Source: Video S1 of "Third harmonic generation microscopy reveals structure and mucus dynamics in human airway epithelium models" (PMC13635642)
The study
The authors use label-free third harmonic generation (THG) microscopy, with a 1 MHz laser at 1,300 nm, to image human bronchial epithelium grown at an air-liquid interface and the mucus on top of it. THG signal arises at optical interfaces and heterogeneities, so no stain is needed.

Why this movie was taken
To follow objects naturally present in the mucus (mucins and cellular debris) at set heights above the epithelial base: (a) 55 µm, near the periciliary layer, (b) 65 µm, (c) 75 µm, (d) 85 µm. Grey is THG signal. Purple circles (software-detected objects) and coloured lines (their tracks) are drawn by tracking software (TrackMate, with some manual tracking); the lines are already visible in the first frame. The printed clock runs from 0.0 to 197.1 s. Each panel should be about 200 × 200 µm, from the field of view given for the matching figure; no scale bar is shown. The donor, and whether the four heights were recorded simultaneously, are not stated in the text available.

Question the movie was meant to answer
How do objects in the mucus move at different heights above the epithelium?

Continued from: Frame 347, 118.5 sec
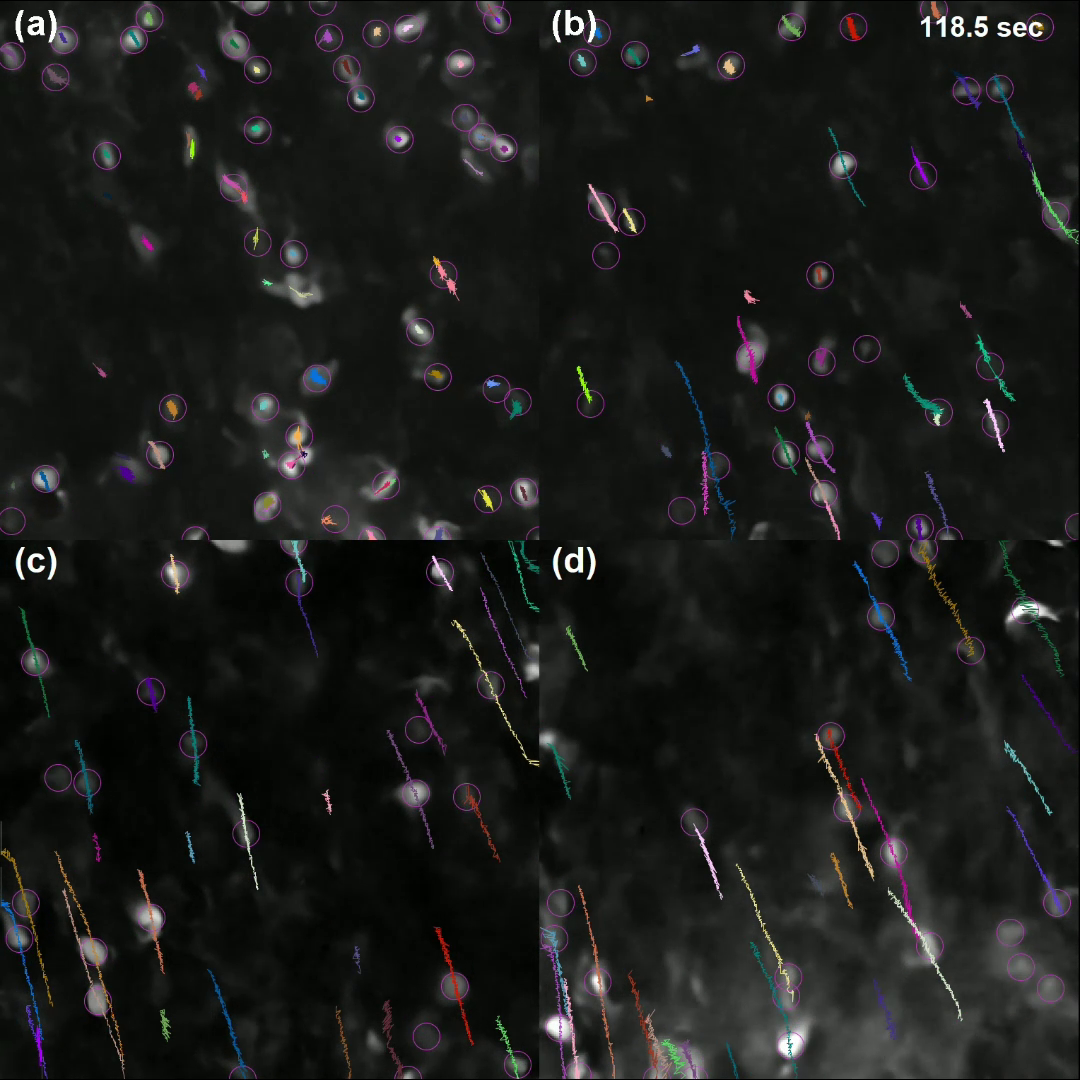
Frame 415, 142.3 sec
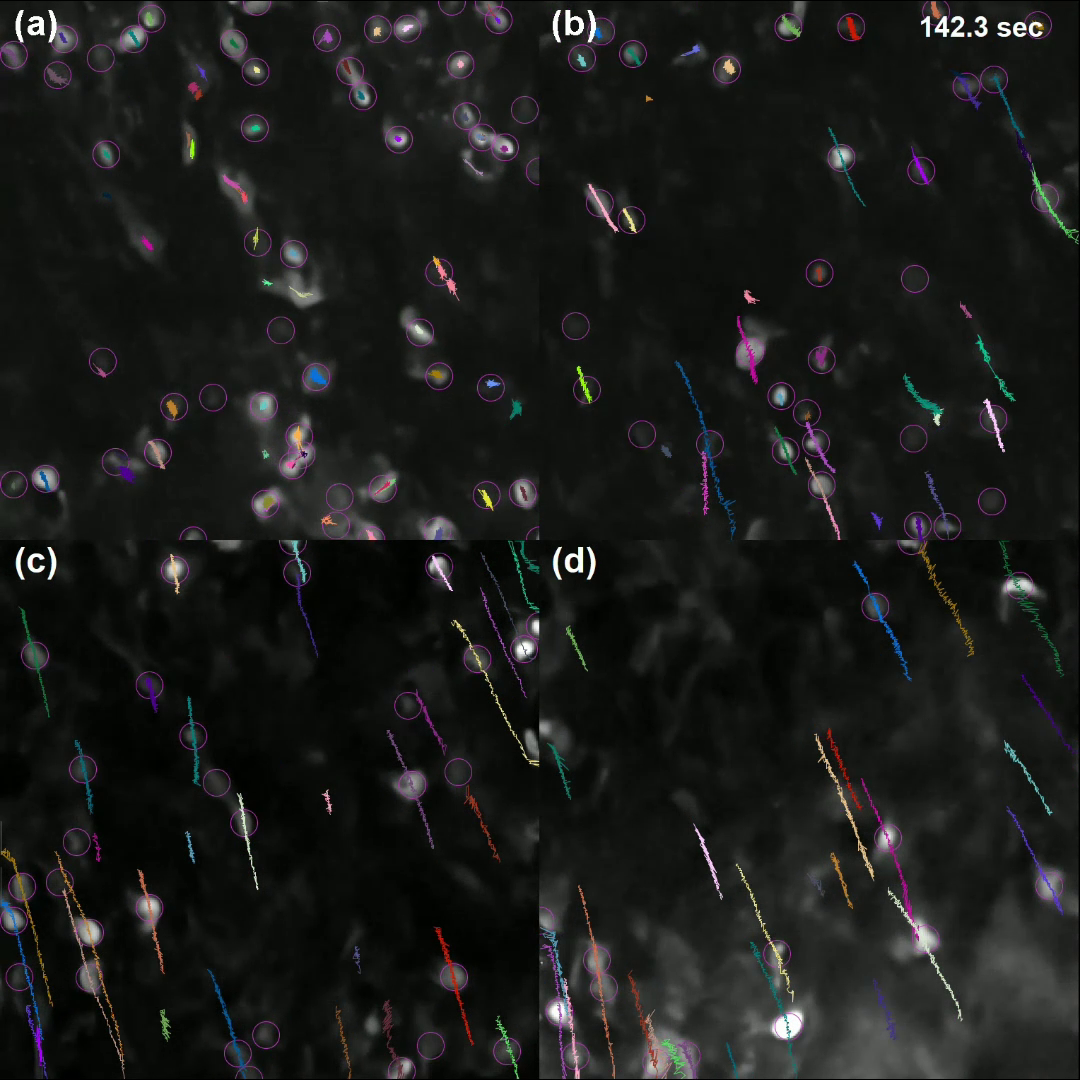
The mucus keeps creeping at its earlier pace, and the sideways shear now shows clearly on both sides of the field at 75 µm. On the side opposite the curved body, two bodies on neighbouring paths advance about 7 and 10 µm in 24 s, while a larger one whose path runs some 25 µm farther in covers about 4 µm. Such a drop suggests a weak zone in the gel beside a stiffer or tethered patch, though small depth differences remain possible. On the curved body's side, the fastest 75 µm body covers about 11 µm and the curved 85 µm body about 10 µm.

The lower gel follows only in places: at 65 µm one body on the first side covers about 7 µm and two on the curved body's side 5 to 6 µm, while most still move about 1 to 2 µm.

At 85 µm two bodies in the middle fade while a bright one beside them does not, probably through slight tilting or vertical drift through focus rather than a general loss of signal. Bright debris moves in at 75 µm from upstream, on the curved body's side. Material at 55 µm stays held.

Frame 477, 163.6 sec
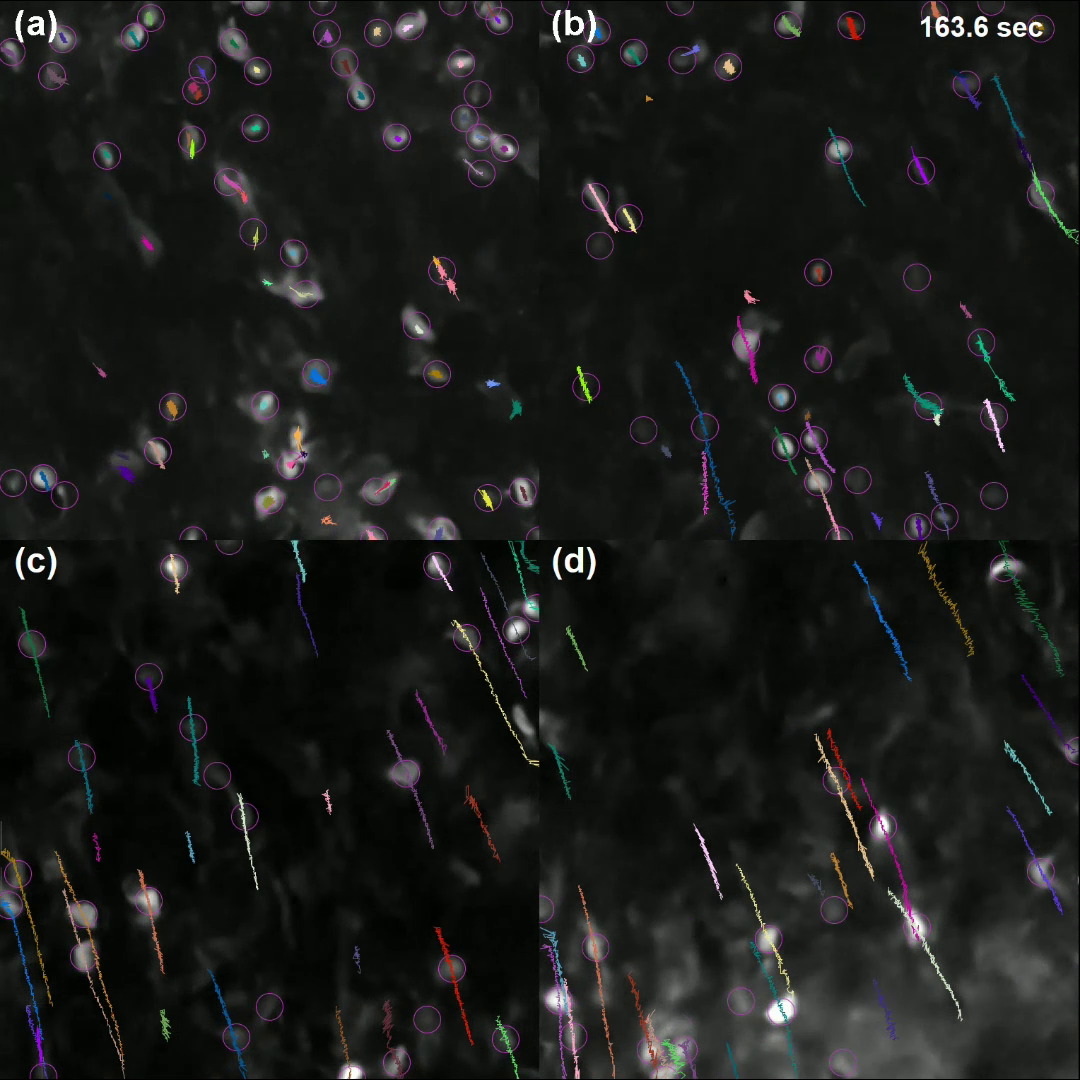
The mucus keeps creeping at about its earlier pace, and at 85 µm the gel now looks locally coherent. Two bright bodies about 40 µm apart each advance 4 to 5.5 µm in 21 s and keep their spacing within about a micron, while another pair about 28 µm apart moves 5 to 6 µm. Mucin networks probably hold small regions together, with weaker gel yielding between them, though two pairs are thin evidence. The curved body still leads at about 9 µm but is clearly dimmer, so it is probably tilting or drifting out of the focal plane as it travels.

At 75 µm the sides still outrun the middle (about 5 to 9 versus 2 to 5 µm). At 65 µm one body covers about 9 µm and a few 3 to 5 µm while most move 1 to 2 µm, so the grip from below remains patchy. Material at 55 µm stays largely held.

A faint body is detectable again, on and off, along one of the middle paths at 85 µm, supporting focus or tilt over dissolution. Fresh debris enters at 75 and 85 µm, so upstream mucus is still feeding this flow.

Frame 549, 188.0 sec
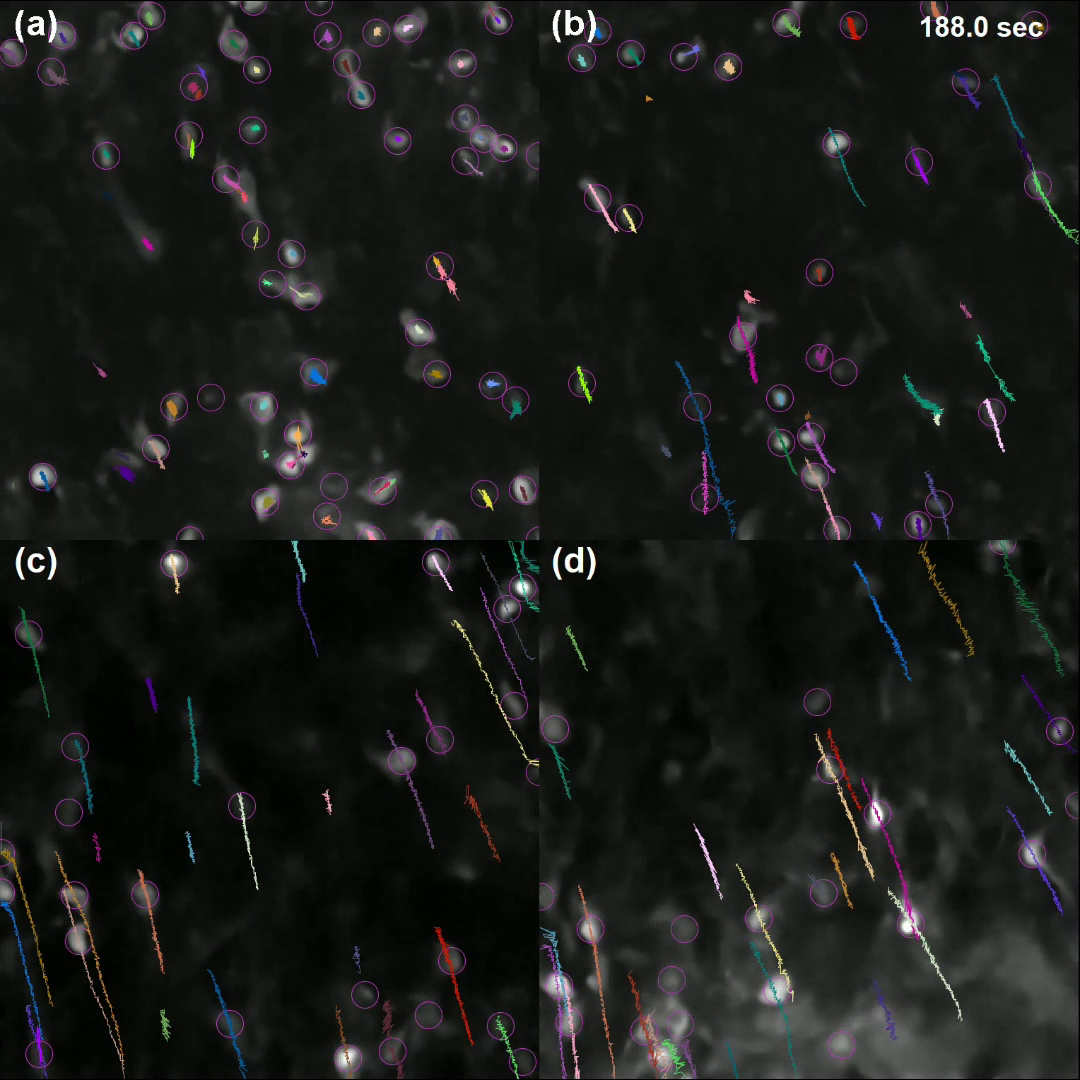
The mucus stays under the same slow, steady shear, and the gel at 85 µm now also stretches along its direction of flow. The two bright bodies I called coherent advance unequally, about 5 µm for the leading one and 3 to 4 µm for the trailing one over 24 s, and their spacing widens from roughly 40 to 42 µm. My coherence idea therefore fails for that pair, although the pair 28 µm apart moves about 8 µm and keeps its spacing within about a micron. The mucin network is probably softer or more weakly linked in the stretched region, unless its two bodies lie at slightly different depths.

The curved body, now only a faint remnant, moves another 7 to 8 µm and reaches the downstream edge, so cargo is carried across the field while also slipping out of focus. At 75 µm, bodies along the sides make up to 8 to 9 µm, but one nearby manages only 3 µm. At 65 µm one covers about 8 µm and two about 5 µm while most move 0 to 3 µm. Material at 55 µm remains held, so the dependence on height has persisted through almost the whole recording.

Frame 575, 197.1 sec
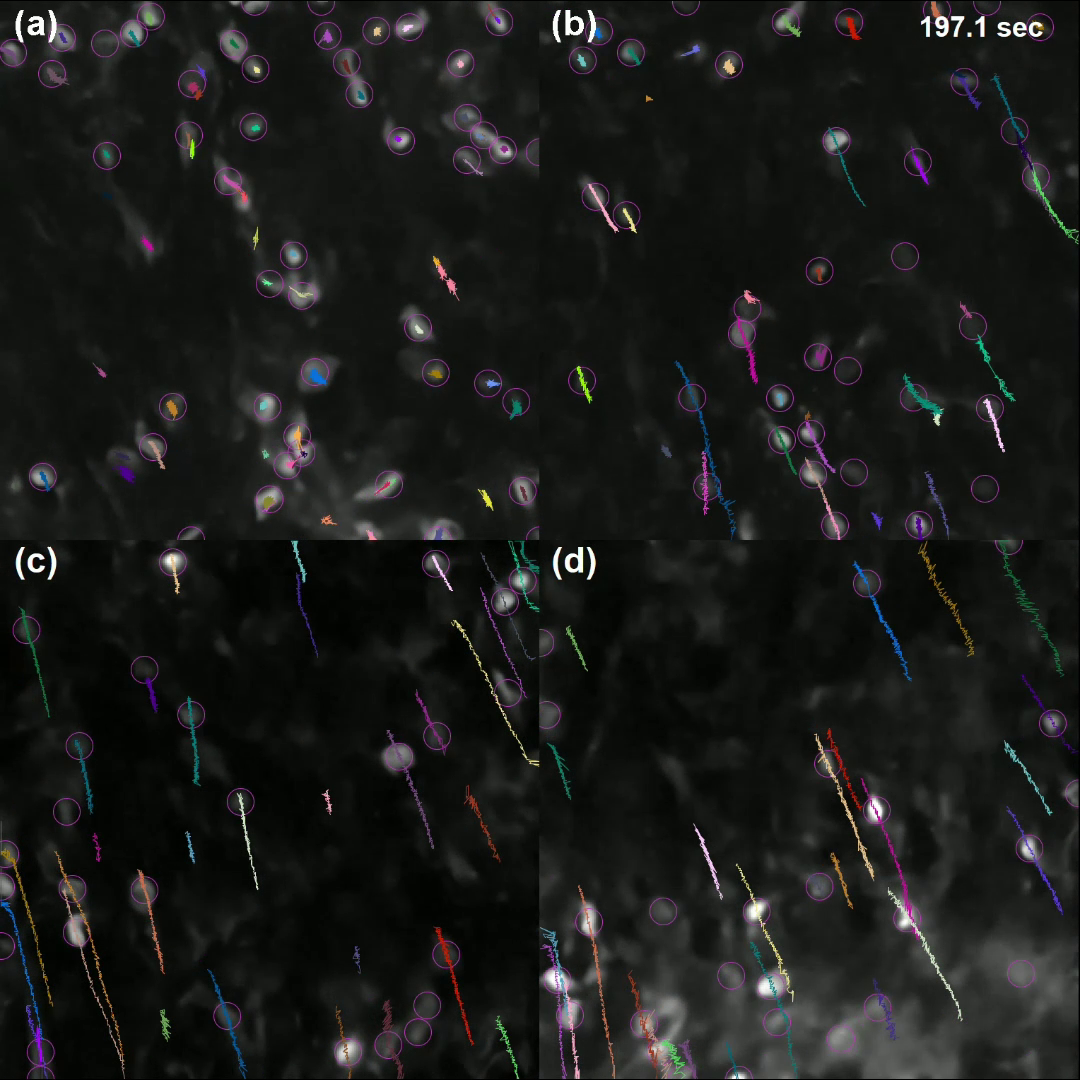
The mucus ends the recording as it began, creeping slowly over a held lower layer. In these last 9 s most bodies at 85 µm advance about 2 to 3 µm, roughly 0.2 to 0.35 µm/s, and at 75 µm mostly 1 to 3 µm. At 65 µm many move only about 1 µm or less while a few reach 3 to 4 µm, and at 55 µm material barely shifts.

The stretch I described at 85 µm is kept: the two bright bodies each move about 1.5 to 2 µm and stay roughly 42 µm apart. There is no sign of elastic recoil, as expected if the gel between them has flowed, although nine seconds is short and the change is only a few times the uncertainty in locating their centres.

Over the recording, motion generally rises with height, with patchy speeds within a layer. That fits a weakly driven viscoelastic gel anchored near the epithelium. Adhesion could explain the anchoring, but these frames cannot identify the driving force or show whether cilia are beating.

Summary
In airway epithelium, secreted mucins form a gel that cilia normally push from below. Here the gel crept in one general direction, without visible surge or reversal, from 0 to 197.1 s. Its own debris served as tracers, visible by THG without stain.

At 55 µm most bodies stayed within about 3 µm, with a few reaching 6 to 9 µm. They are probably attached to the epithelium or held by mucin. At 65 µm nearly fixed bodies lay among moving ones. At 75 µm most continuously followed bodies travelled about 23 to 36 µm, but two near the downstream edge made only 12 µm and one near the side about 67 µm. At 85 µm they travelled about 38 to 58 µm. Debris entered and left the field, including a curved body that moved about 42 µm between 56.0 and 163.6 s and faded as it went, probably by tilting or leaving focus.

The system behaves like a viscoelastic gel yielding over an anchored base. Cilia were not visible, so weak ciliary drive, drainage or another fluid flow could each supply the push.

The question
Objects generally move farther with height. Averaged over the recording, most speeds were near zero at 55 µm, about 0.01 to 0.13 µm/s at 65 µm, 0.12 to 0.19 µm/s at 75 µm and 0.2 to 0.3 µm/s at 85 µm. Exceptions reached about 0.35 µm/s at 65 µm and 0.45 µm/s at 75 µm, and some 75 µm bodies made only 0.06 µm/s, so location within a layer matters too. Comparing 0.0 with 197.1 s shows the trend, and 56.0, 96.6 and 163.6 s show that it persists. The movie answers clearly how objects move here, but only partly in general: the scale is assumed, simultaneity is unknown, one field is shown, and the cause is not visible.

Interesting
1. Gel rearranges laterally. At 75 µm one body starts about 33 µm upstream of a slower neighbour and draws level by 197.1 s, with paths roughly 20 to 25 µm apart. Elsewhere, around 96.6 s, a body moving 9 µm in 22 s slides past one moving 1 µm, about 15 µm away. The gel has probably flowed rather than merely stretched. Relative motion is certain; the mechanism is uncertain because depth may differ. Fast volumetric THG with microrheology would test it.

2. Flow direction turns across the field. At 85 µm, paths on opposite sides of the upstream half differ by roughly 20°, and the straighter side bends toward the other farther downstream. Mucus may funnel around held material, follow uneven ciliary drive or move vertically; it may also be part of a larger circular current, which is known in such cultures (PMC5799192). The turn is fairly certain, its cause is not. Imaging cilia beneath a wider flow map, before and after slowing their beat, would help.

3. Held bodies may be aligned by shear. At 55 µm roughly two thirds of the elongated bodies lie within about 20° of the flow; the others, some in clusters or cut by the field's edge, do not. They could be cells or strands pulled by moving mucus. In pig trachea, MUC5AC from goblet cells is thought to anchor moving mucus strands at many points (PMC5596833). I am unsure that this holds here; measuring orientations across fields, then loosening mucin with a reducing agent, would test it.

